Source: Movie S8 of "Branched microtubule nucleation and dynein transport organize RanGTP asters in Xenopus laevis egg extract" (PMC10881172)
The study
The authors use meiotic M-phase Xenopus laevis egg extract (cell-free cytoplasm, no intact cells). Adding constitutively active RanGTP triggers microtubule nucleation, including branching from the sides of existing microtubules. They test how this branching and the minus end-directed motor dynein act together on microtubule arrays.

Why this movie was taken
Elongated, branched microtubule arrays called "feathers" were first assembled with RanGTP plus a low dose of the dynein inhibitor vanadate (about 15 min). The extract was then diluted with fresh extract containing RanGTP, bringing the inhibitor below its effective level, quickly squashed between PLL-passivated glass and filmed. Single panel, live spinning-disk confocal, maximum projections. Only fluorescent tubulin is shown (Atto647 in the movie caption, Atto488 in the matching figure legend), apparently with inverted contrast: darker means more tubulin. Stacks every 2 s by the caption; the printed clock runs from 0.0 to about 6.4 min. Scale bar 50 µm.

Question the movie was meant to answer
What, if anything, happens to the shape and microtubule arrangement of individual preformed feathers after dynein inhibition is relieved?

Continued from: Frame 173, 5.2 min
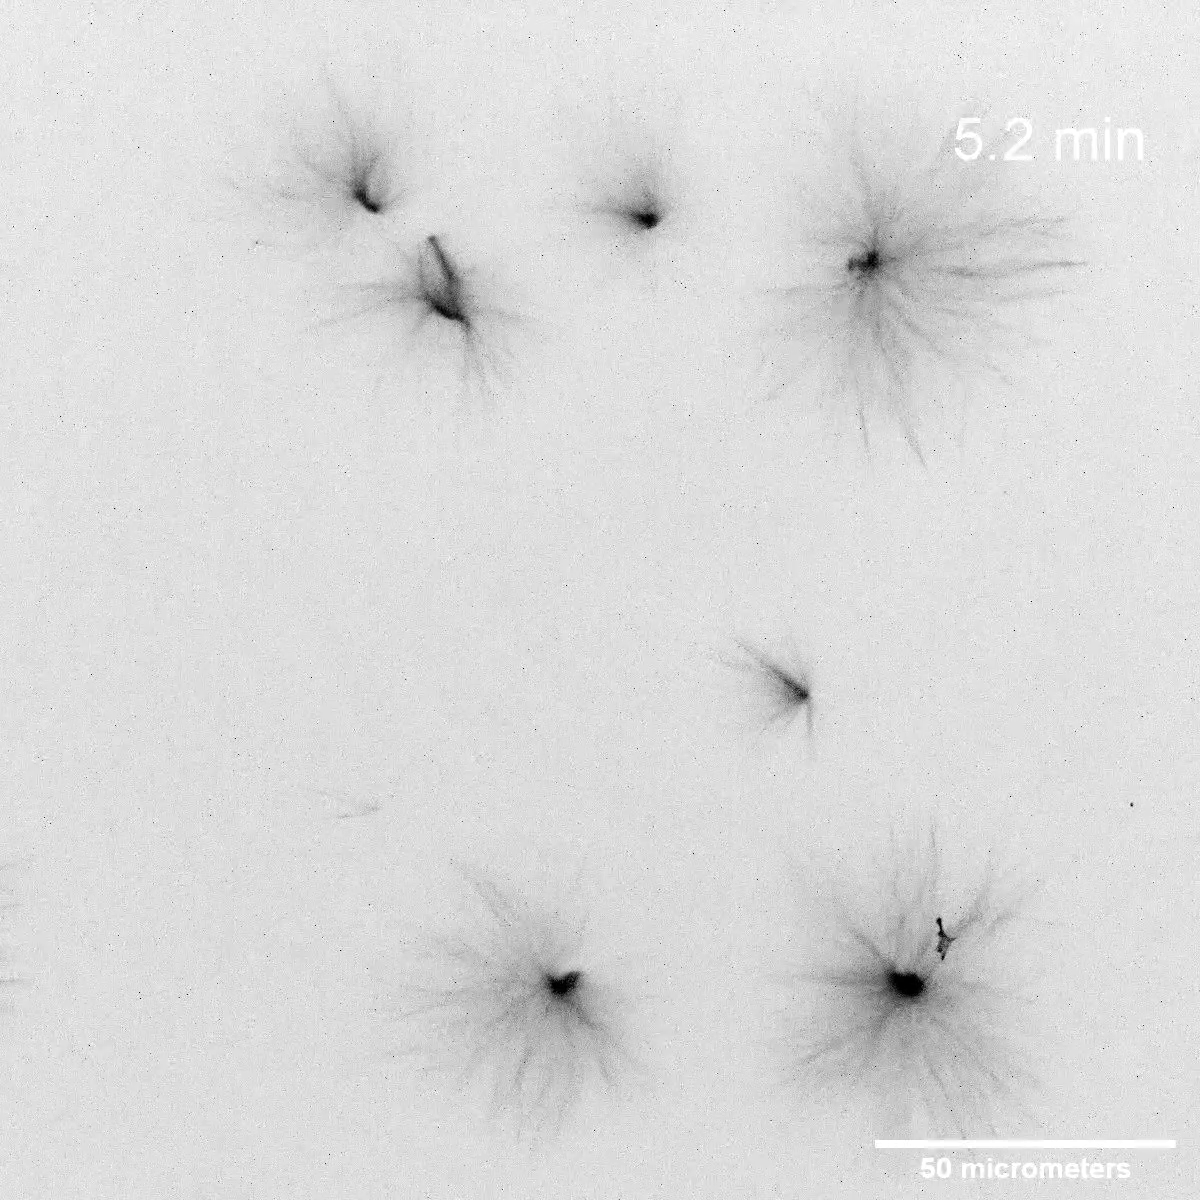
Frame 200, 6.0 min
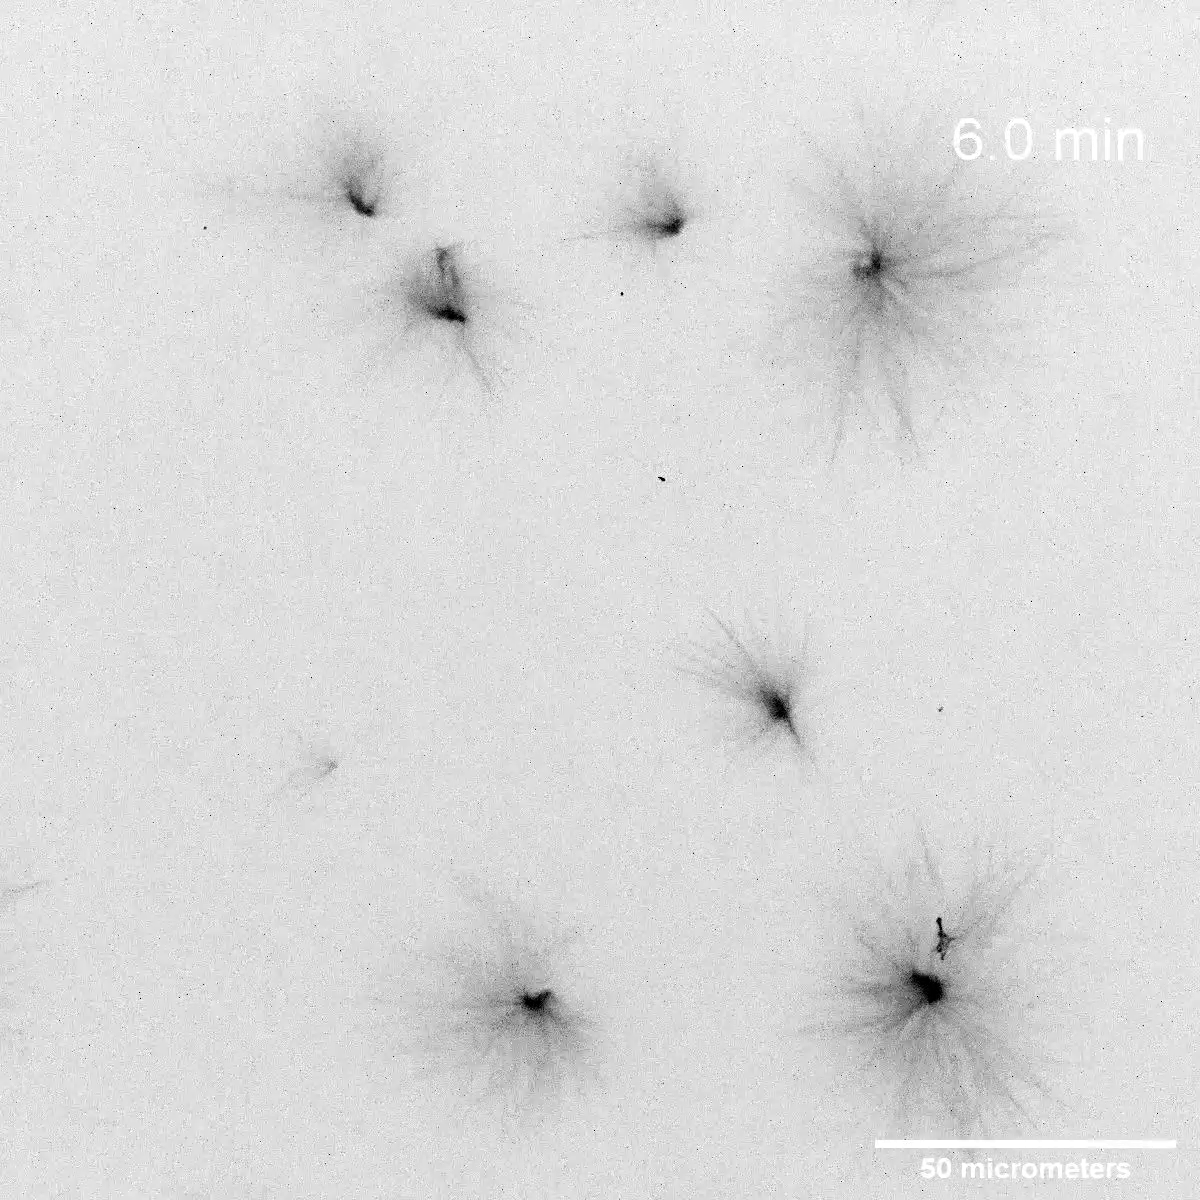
The late-arriving V-shaped fan is becoming two-sided, probably because dynein draws its minus ends inward while branching supplies more microtubules. Its focus moves about 4–5 µm into its fan and fills out. Strands now spread around much more of it, and one trails behind, opposite the main bundle.

The small central array's stub shortens slightly and frays into thinner strands while its dense end stays put. This suggests gradual unbundling or sorting rather than whole-array transport. A second, fainter latecomer, already two arms meeting at a small vertex, moves about 10 µm and fills in between its arms, perhaps starting the same transition; flow may carry part of that movement.

The lower small and large feathers' cores move about 5 and 4 µm in opposing directions past stationary debris, parting by about 8 µm, and the middle upper array moves about 4 µm away from its fan. Local pulling or pushing on the asters could do this. None of the mature asters expands. The middle upper array has now lost nearly half of the tubulin signal it had at 2.8 min and is one-sided again, and the original V-shaped array also thins. The right upper aster keeps its signal, so uniform bleaching is unlikely; faster turnover than assembly, or a local focal change, could explain the losses.

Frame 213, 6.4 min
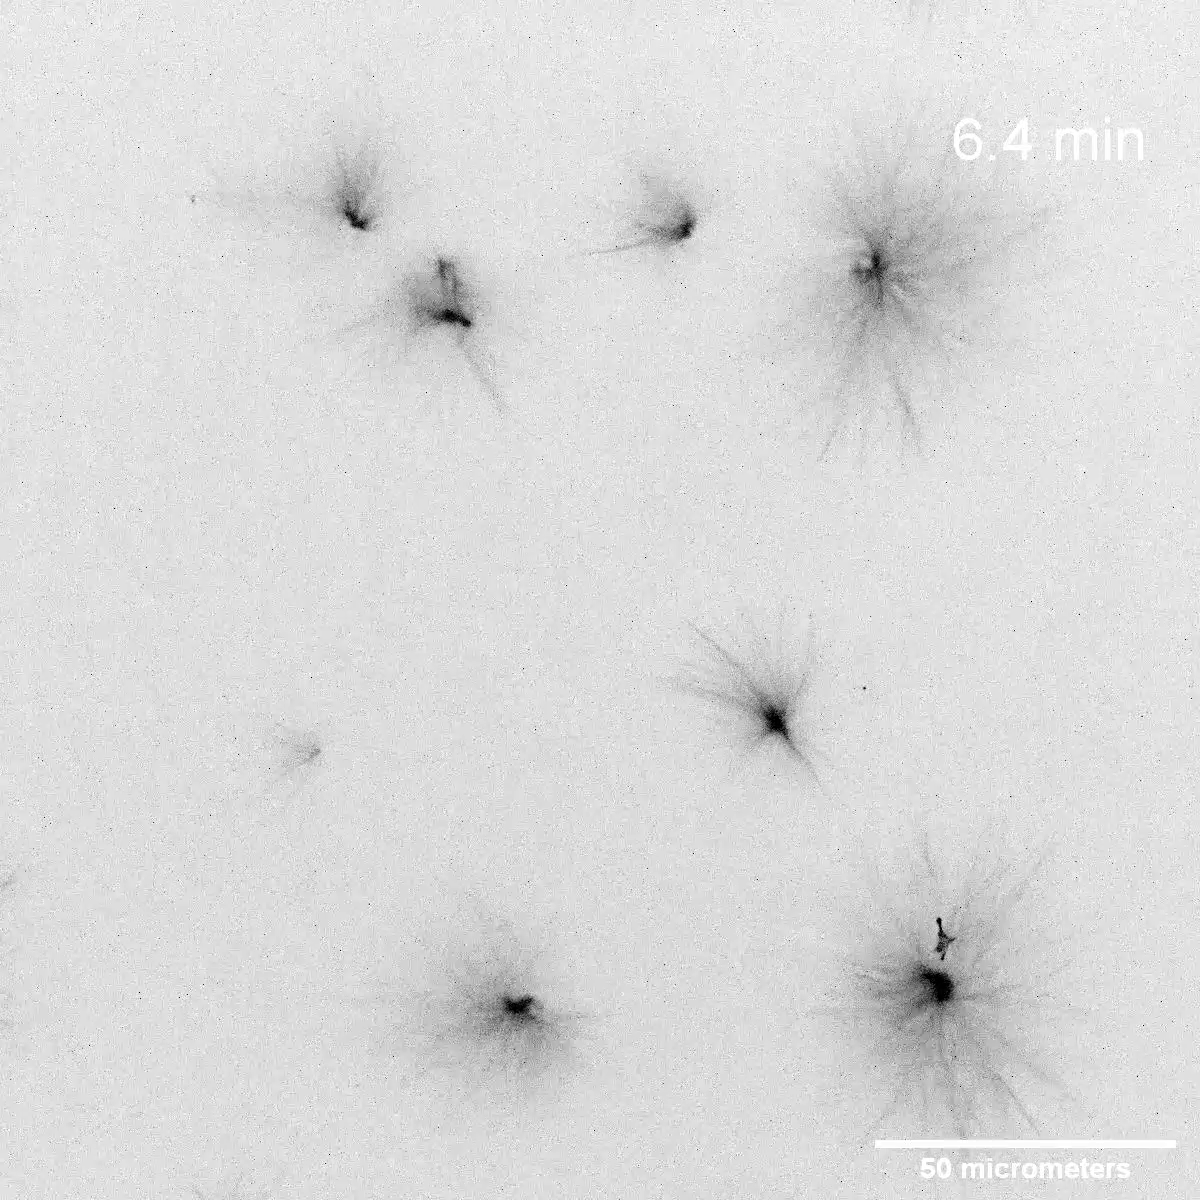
The arrays keep approaching asters mainly by rearranging, with minus ends probably held in compact foci by dynein. The late V-shaped fan shows this best: its core rounds up and retreats about 2 µm from the main fan toward its trailing strand, while strands now leave on most sides. The second, fainter latecomer's vertex moves about 3.5 µm into its fan, which fills in, supporting an early transition.

The middle upper and original V-shaped arrays also move about 2 µm away from their denser fans. My idea that motors pull hardest along the denser side therefore cannot be general; pushing by growing tips or local flow may contribute. The lower cores part further, to about 70 µm.

Growth is now local. The right upper aster barely moves or expands, suggesting balanced growth and turnover, although its core remains loose. The middle upper array keeps only about half of its tubulin signal from 2.8 min and the V-shaped array about three-quarters.

Conversion remains uneven: the small central array's stub shortens slightly but persists. The movie shows feathers becoming fans and near-radial asters after dilution; attributing this to dynein requires a parallel control with inhibition maintained.

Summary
In this egg extract, RanGTP is known to release factors that nucleate daughter microtubules along existing ones, with shared polarity and shallow angles (PMC6519983). Dynein, working with partners such as NuMA, can gather minus ends (PMC11812572). The movie fits these activities acting together after dilution, although it labels only tubulin. At 0.0 min most arrays are sparse, narrow feathers, and one is already V-shaped. By 0.8–1.3 min dense ends tighten and fans fill; the sudden shared displacements around 1.3 min are movement of the field. By 2.0 min most arrays are broad half-asters around compact, probably minus-end-rich foci. From 2.8 to 4.4 min strands spread behind the foci, and the right upper and both lower arrays become nearly radial. Most growth has then stopped: by 6.4 min the middle upper array has lost about half of its peak tubulin signal and the V-shaped array a quarter, while foci keep moving. A late-arriving bundle repeats the sequence from about 4 min, and a fainter second one starts it. Conversion is uneven: the small central array keeps a stub, and the middle upper array, nearly radial at 4.4 min, is one-sided again.

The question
Individual preformed feathers lose their elongated form and become compactly focused fans, several of them near-radial asters. The movie answers this clearly for shape: compare 0.0, 2.0 and 4.4 min, especially the large feather, and follow the late bundle from 3.6 to 6.4 min. It answers only partly for microtubule arrangement and cause. Focused minus ends with outward plus ends are inferred, because tubulin shows no polarity and individual sliding is unresolved. Two of the study's other movies help. Feathers in Movie S1, not diluted, widen but mostly stay elongated and one-sided, and the large ones lose rather than gain a dense centre. In the simulation of Movie S7, adding dynein turns a feather nearly radial within about two minutes while its vertex advances about 13 µm into the array, much as the right upper focus advances here. Dilution also supplies fresh tubulin and RanGTP, and vanadate can affect other ATPases, so a dilution control that maintains dynein inhibition is still needed.

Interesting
First, the two lower asters separate: their cores go from about 47 µm apart at 2.0 min to 51 at 4.4 and 70 at 6.4, after a faint thread between them disappears. The V-shaped and middle upper foci also part, from about 38 µm at 2.8 min to 55. The lower pair reaches 10–12 µm/min, near the limit for kinesin-5 stepping at 100 nm/s along both of two antiparallel microtubules (PMC1716758), and little overlap is visible, so sliding alone seems unlikely. Organelle-bound dynein or actomyosin, which separate asters in interphase extract (PMC7759381), or diverging flow could contribute. I am confident of the movement, not the cause; inhibit each motor and track organelles and free beads, since the stationary debris may be stuck to the glass.

Second, the V-shaped and small central arrays stay about 20–23 µm apart, despite a faint strand between them from about 3.1 to 4.4 min. Their overlap may be too sparse or wrongly oriented for dynein to merge them, or six minutes may be too short: RanGTP asters in Movie S1 gather into clusters over roughly ten. Moderately sure they remain separate; track EB1 comets and vary spacing and dynein activity.

Third, the right upper aster's core loosens and splits by 5.2 min, while its surrounding strands persist. Minus ends may be escaping the focus, but a focal change is plausible, so confidence is low. Image NuMA and γ-tubulin through full, unprojected stacks.

